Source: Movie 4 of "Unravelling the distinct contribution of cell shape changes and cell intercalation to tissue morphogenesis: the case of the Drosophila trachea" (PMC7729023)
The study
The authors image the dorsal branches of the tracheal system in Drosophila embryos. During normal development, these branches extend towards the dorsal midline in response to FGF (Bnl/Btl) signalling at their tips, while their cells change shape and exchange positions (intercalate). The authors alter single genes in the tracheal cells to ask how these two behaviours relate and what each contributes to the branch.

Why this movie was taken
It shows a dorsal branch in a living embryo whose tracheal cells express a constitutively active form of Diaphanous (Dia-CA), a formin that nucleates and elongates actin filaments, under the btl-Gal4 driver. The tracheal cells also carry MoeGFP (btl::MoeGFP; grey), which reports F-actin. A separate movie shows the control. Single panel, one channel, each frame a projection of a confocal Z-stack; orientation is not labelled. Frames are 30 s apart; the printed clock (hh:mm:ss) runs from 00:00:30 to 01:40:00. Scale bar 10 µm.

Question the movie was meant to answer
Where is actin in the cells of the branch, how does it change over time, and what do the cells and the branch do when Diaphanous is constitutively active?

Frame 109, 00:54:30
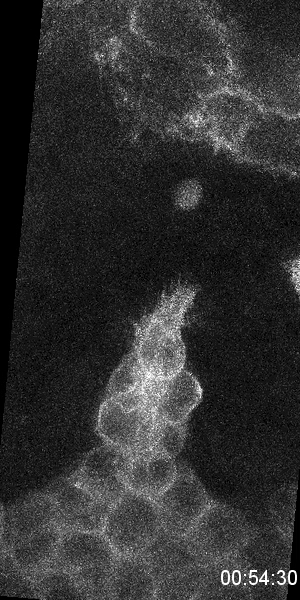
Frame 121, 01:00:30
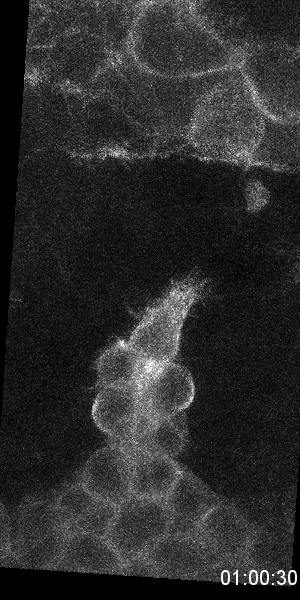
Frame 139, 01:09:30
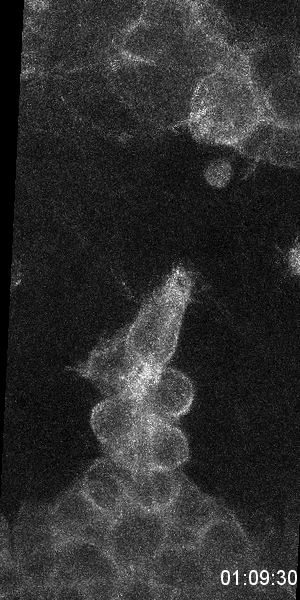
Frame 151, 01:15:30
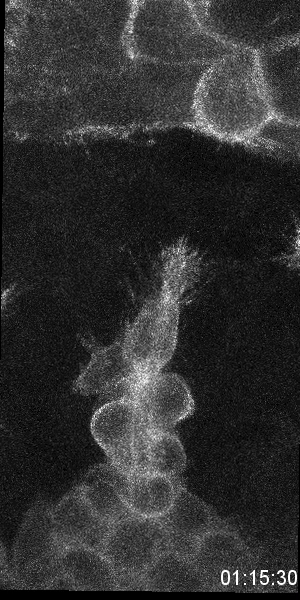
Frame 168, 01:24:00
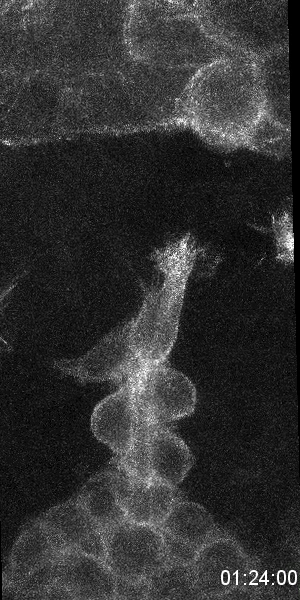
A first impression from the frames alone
Paired round cells spread out to one per level without elongating. Seen: the followers form two side-by-side pairs at 00:54:30. By 01:40:00 they sit at separate levels on alternating sides of the core, still bead-like. Known: stalk-cell elongation and intercalation normally go together in dorsal branches. Inference: rearrangement may be separable from cell stretching when Diaphanous is constitutively active. Junction remodelling is not shown, because two core lines persist.

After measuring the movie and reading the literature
Round airway cells spread out without stretching
In one fly airway branch with over-active Diaphanous, five round cells behind the tip spread further apart along the branch with little stretching, which fits a conclusion the source paper already draws from other branches with a junction marker.

During normal growth of a dorsal branch, stalk cells lengthen and change from side-by-side to end-to-end. The first reader thought that with active Diaphanous the cells behind the tip do the second without the first.

What this movie cannot show comes first. It has no junction marker and no depth, so intercalation itself is untested. The one sign that could have been seen, a change of neighbour order, is absent: the same top-to-base order held in 8 of 8 frames. The cells were not two level pairs at 00:54:30 but already staggered, and the lower right cell seems to have come from behind its neighbours: it is not separable in frames 50-74 and appears from about frame 86.

What is seen, in 1 branch and 5 cells, is axial spreading. The distance from upper right cell to base cell grew from about 8-9 to 12-13 µm by three methods. The axis turned by no more than 4 degrees from vertical, so neither drift nor rotation explains it. Spreading is uneven: two of four gaps widened clearly, one slightly, and one equivocally.

The followers stayed compact. Four of 5 showed no rise in axial/transverse ratio; the lower right cell rose to about 1.2-1.3 in both measurements, perhaps because more of it came into view. None became long and thin. The leading cell did elongate, and the upper left follower was a lateral wedge for a time. Two core actin lines persisted without merging; they may be apical cortex beside a lumen, which is inference.

The best explanation, about 65% for this branch, is intercalation of cells that cannot elongate. It leans on the source paper, where 70.6% of 86 Dia-CA branches intercalated normally and cells measured 6.33 against 11.89 µm. Sliding without junction exchange (about 20%) and emergence from depth (about 15%) remain open. The control MoeGFP branch is smooth by eye; no second Dia-CA movie could be opened.

The idea is not new. 'Cell intercalation does not require cell elongation' heads section 2.2 of the paper. Figure 3d shows this movie, 3g autocellular junctions in Dia-CA, and 3i live E-cadherin imaging close to what the reader proposed. Figure S3 adds that stronger Dia-CA also impairs intercalation. Only a spacing measurement from one branch is left over, and it adds little.

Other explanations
1. Bodies sliding apart along the core with no junction exchange in this branch: about 20%. For: fixed order in 8 of 8 frames, staggered start, two persisting core lines, and 29.4% of the paper's branches not scored as normally intercalated. Against: most Dia-CA branches do exchange junctions. Not excluded.

2. Depth or projection: overlapping cells coming into view, mainly R2: about 15% as the main cause, likely a part. For: R2 not separable in frames 50-74, second arc behind L2 in frame 68, R2's outline grows (long axis 3.7 to 5.5 µm). Against: R1-B and L1-B also grow and do not use R2's position.

3. Hidden stretching along the core: about 25% that some occurs, compatible with any of the above. For: the core lengthens (hub to B 10.0 to 14.3 µm); R2 becomes modestly longer axially. Against: not needed, as late gaps of about 3-5 µm are below the paper's 6.33 µm junctional length; but centre gaps and junctional length are different measures, so this is a weak argument.

4. Drift or rotation from registration: under 3% (relative distances, axis within 4 degrees).

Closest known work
PMC7729023, the source paper, is the nearest and the only paper opened. Same: genotype, this movie, round cells, rearrangement separable from elongation, with Ecad over 86 branches. Different: no body-spacing track. Left as new: only that spacing measurement, 1 branch, 5 cells. Not opened, abstracts only: PMC6894751 (Sidekick in axis-extension intercalation) and PMC3707080 (apical Dia in tubes); neither abstract tests Dia-CA in tracheal intercalation. Searches for myosin-independent tracheal intercalation found nothing closer in the open set.

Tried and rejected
Free-radius circle fits: radii jump between 16 and 28 px, so only centres used. Ellipse fits: several radii at the bound, L1 and early R2 centres uncertain by 4-5 px; therefore repeated by watershed with axis projection, which leaked for B at frame 100 and for L1 into the core. My earlier wording 'no trend to elongation' is withdrawn for R2, and 'rises steadily' is withdrawn. Core-line merging: none found, but MoeGFP cannot separate apical cortex from junction. Cell shape in the control movie was judged by eye, not measured.

